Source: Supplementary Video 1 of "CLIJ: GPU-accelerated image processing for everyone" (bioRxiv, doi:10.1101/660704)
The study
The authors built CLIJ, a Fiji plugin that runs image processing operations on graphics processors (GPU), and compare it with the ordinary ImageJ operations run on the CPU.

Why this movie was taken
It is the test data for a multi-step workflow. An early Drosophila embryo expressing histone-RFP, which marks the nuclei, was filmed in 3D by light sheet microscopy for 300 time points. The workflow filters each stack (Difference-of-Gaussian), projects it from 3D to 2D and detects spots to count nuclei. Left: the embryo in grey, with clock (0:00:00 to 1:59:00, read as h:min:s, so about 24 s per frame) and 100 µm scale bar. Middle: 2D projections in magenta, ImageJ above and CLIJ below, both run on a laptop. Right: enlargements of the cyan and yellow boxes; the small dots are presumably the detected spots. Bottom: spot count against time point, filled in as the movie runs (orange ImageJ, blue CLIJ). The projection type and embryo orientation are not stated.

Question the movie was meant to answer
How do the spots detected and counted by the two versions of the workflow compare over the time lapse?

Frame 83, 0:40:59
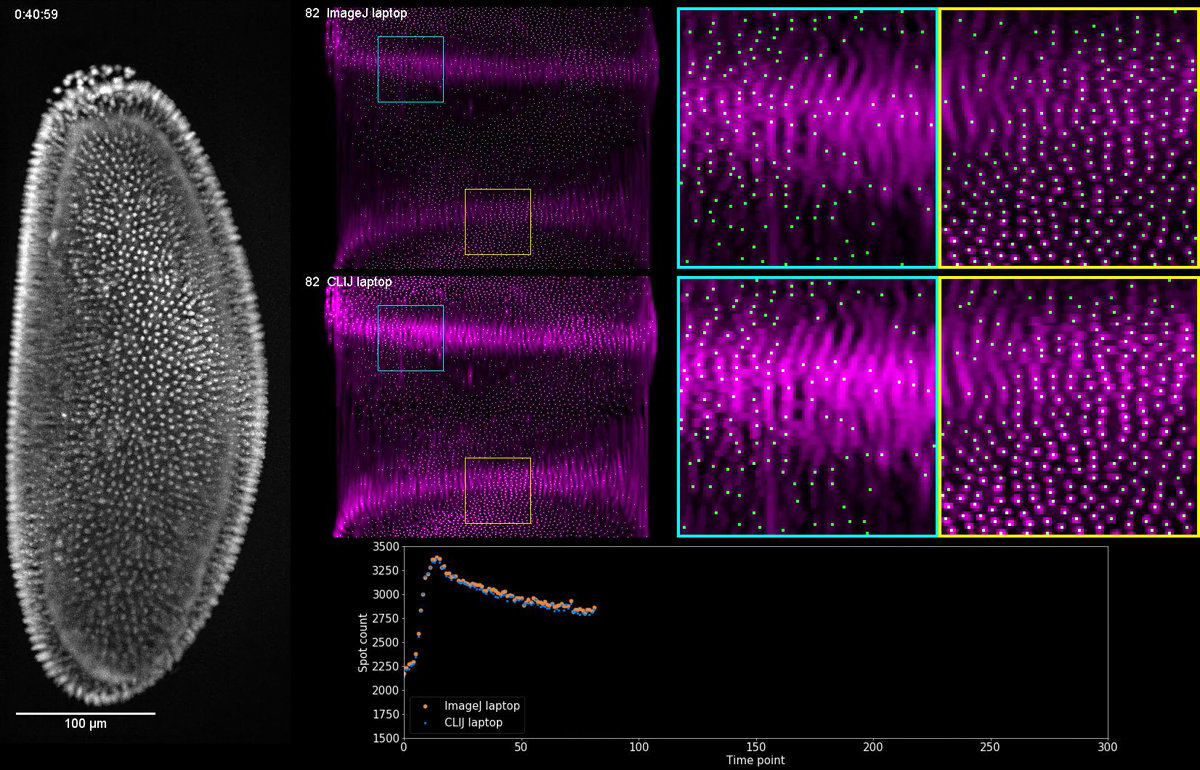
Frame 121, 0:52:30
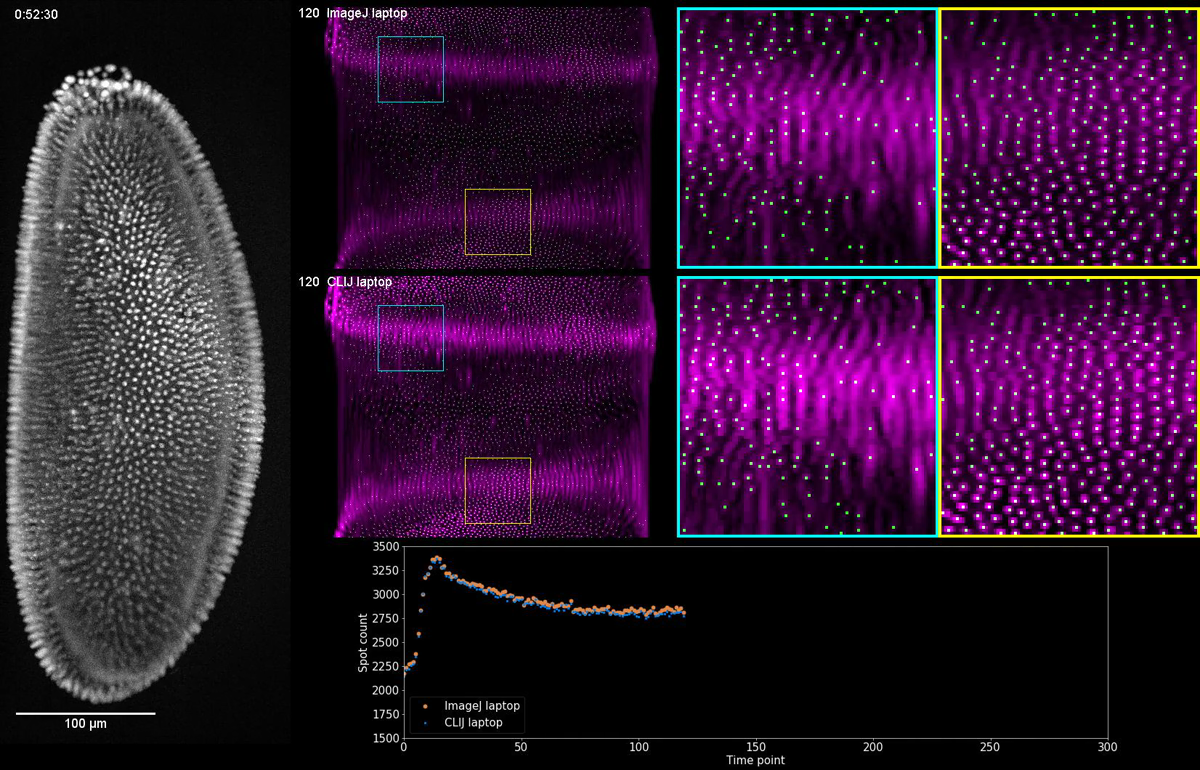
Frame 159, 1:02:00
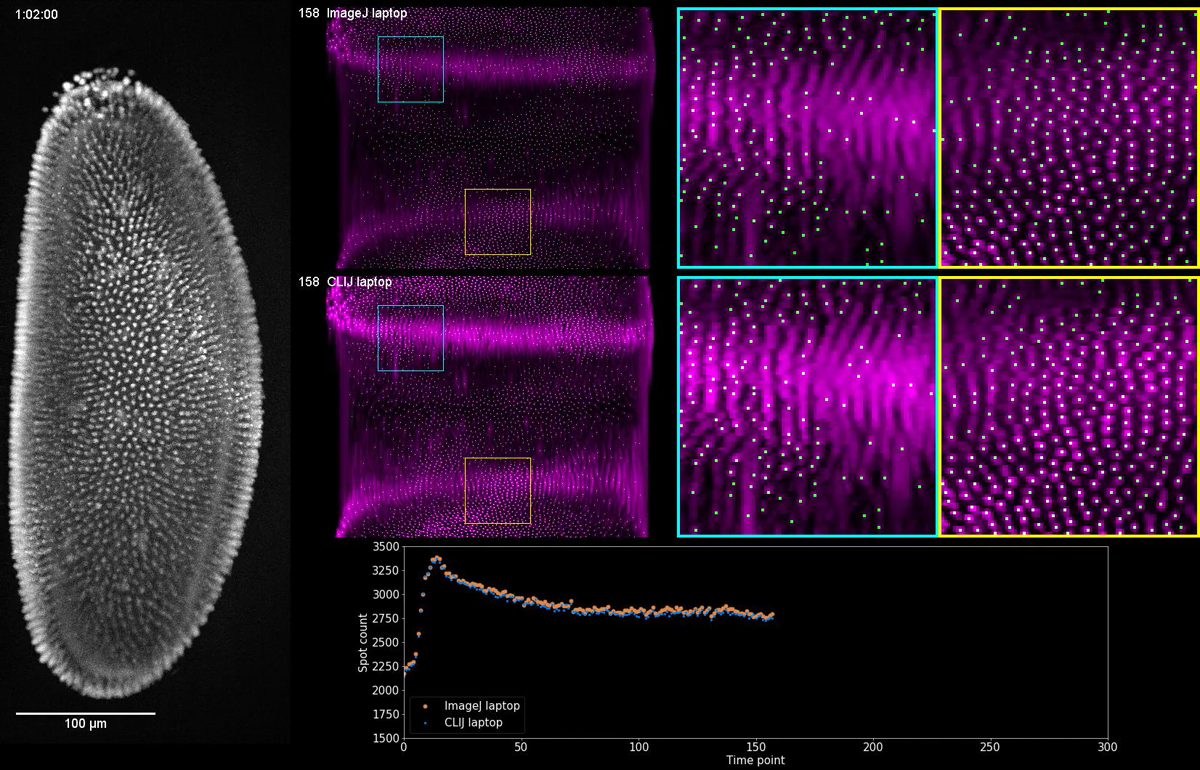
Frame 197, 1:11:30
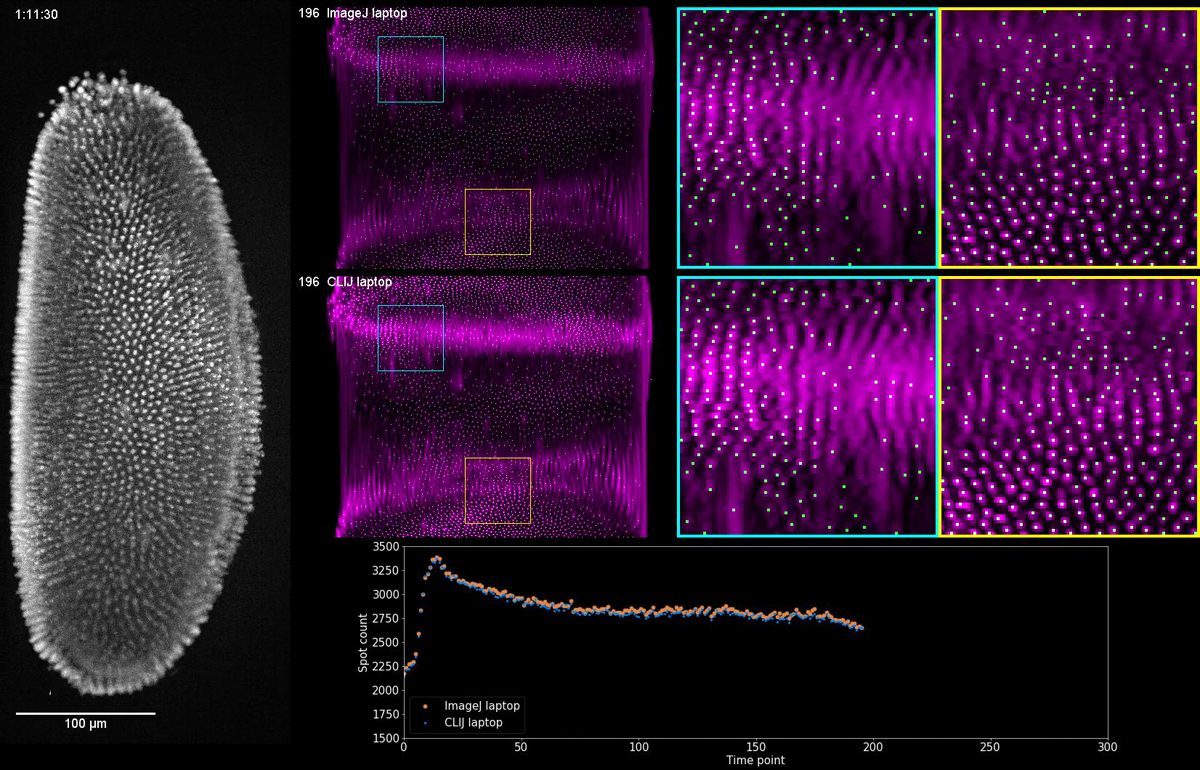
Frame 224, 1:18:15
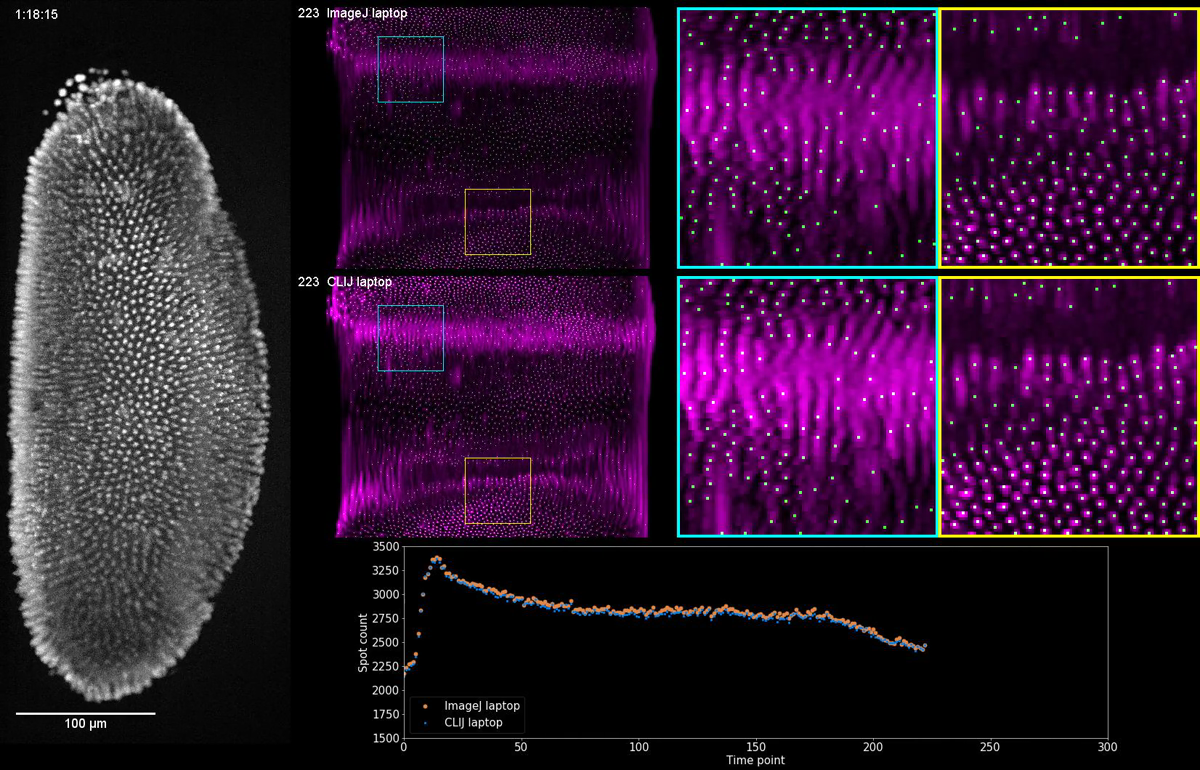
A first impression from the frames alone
Two deep, blurred chromatin bodies drift tailward together before and during early gastrulation. Seen: two diffuse streaks, one near each side of the enlarged region, keep their spacing while both move toward the posterior from about 0:43 to 1:15. I estimate roughly 10-20 µm by eye from the contact sheets. The drift starts before the ventral furrow is visible at about 1:08. Inference: if these are chromatin masses below the epithelium, they may report slow yolk or basal cytoplasm flow, or a tailward shift of the whole sheet that precedes visible gastrulation. The notes mention the patches but not their shared motion. The identity of the streaks, and whether surface nuclei move equally, are not settled.

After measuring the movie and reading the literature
Deep bodies drift tailward beneath headward-moving surface nuclei
In one fly embryo, just before and as gastrulation begins, 7 of 8 blurred bright bodies that probably lie below the surface layer moved toward the tail while the surface nuclei beside them moved toward the head.

Depth could not be measured and there is no second embryo, so what follows separates what is seen from what is inferred.

Seen: the two blurred streaks in the cyan box travel tailward by about 16 and 17 µm between about 0:43 and 1:15, keeping their spacing within 4 enlargement pixels, in both the ImageJ and CLIJ images. Surface nuclei in the same box move headward, by about 6-17 µm depending on the window. The embryo outline shifts by only a few pixels. The first reader's alternative, a tailward shift of the whole sheet, is therefore refuted. Eight bodies could be followed along the flank: seven moved tailward while the surface beside them moved headward (7 of 7 in frames 140-180; 5 of 5 in frames 86-180); the eighth was essentially still. One of the seven moved less than 1 µm in that window. Across the panel, surface motion was headward in 22 of 23 windows in the posterior and middle, and tailward in 5 of 5 windows nearest the head.

Inferred: that the bodies are deep. In a cylindrical maximum projection an object near the axis is smeared over a wide angle; the bodies are tall, and one lengthens from 7 to 31 pixels. Surface nuclei could not be compared fairly, because detection dots are drawn on them. That they are yolk nuclei or dropped nuclei rests on the histone label and on appearance by eye around mitosis 13.

Also inferred: that an internal return flow carries them. Surface flow from the poles to the middle is known in stage 5 (PMC1794437), and a fluid model for cycles 4-6 predicts core motion opposite to the cortex (PMC10645513). Several measurements do not fit a simple version. Ten-frame velocities were opposite in only 78 of 113 windows, near chance for four bodies. The left streak stood still in frames 50-86 while the nearby surface was already moving headward. Two bodies moved about 2.5 times as far as the surface beside them, more than the model allows, unless the finer cyan windows are the better reference. Two bodies just anterior to the middle also went tailward. Active transport is not excluded.

The source paper does not discuss this; Suppl. Fig. 6 shows the streaks without comment. What is left as new is the opposed motion in cycle 14, in one embryo. The raw stacks are listed as online and would settle depth directly.

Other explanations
1. Stage drift or tailward shift of the whole sheet: tested, rejected. 2%.
2. Rigid tilt of the embryo: tested indirectly. Surface is headward in 22 of 23 windows at x 65-225 on all five bands, where a tilt would move near and far sides oppositely; outline changes by a few px. 5%.
3. Projection or rendering artefact: both pipelines give the same two tracks, but they share the same raw data. The tall shape is largely projection/PSF. 8%.
4. Active transport of yolk nuclei instead of passive carriage by flow: cannot be tested here. The weak velocity coupling (78 of 113 windows) leaves room for it. 18%.
5. Debris outside the embryo: unlikely. 5 of 6 bodies shift dorsally 6-10 px in f180-214, at ventral furrow time; A75 does not. C143-like signal fades at mitosis, by eye. 7%.

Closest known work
Nearest for the surface: PMC1794437 (opened, passages): nuclei flow from both poles towards the middle in stage 5, more dorsally than ventrally. Same: our surface motion. Differs: passages returned for the word yolk describe no deep motion.
Nearest for the core: PMC10645513 (opened, passages): in cycles 4-6 cortical flow to the middle drives interior flow to the poles; flows become much smaller from cycle 7. Same: core opposes surface. Differs: earlier stage, all nuclei, two-ended.
PMC5843464 (opened, passages): whole-embryo surface flow, thin-shell model. PMC11586522 (opened, passages): recirculating flow in ventral furrow formation, later. PMC8641897 (opened, passages): surface nuclei, cycles 11-14. PMC5374399 and PMC4128758 (opened, passages): nothing on yolk nuclear motion found. PMC4846315 and PMC4636290: seen in search results, not opened.
Left as new: only the opposed motion of deep bodies and surface in cycle 14, in one embryo.

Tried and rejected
Could not be run: depth, a second embryo, yolk marker, passive versus active transport. Came out against a simple return flow: no tight speed coupling (opposite signs in 78 of 113 windows, near chance for E202, F108, G214, H187); left streak still in f50-86 while surface moved; deep motion up to 2.5 times the surface beside it. Rejected: stage drift, motion shared with surface, pipeline difference, repeated frames. Invalid: nuclear height of 1 px (detection dots). C136 merged with C143 and was dropped. Some single-nucleus kymograph tracks hopped or hit the edge, so cumulative correlation was used; its first run failed on a library argument and was redone. No deep body was trackable near the head.

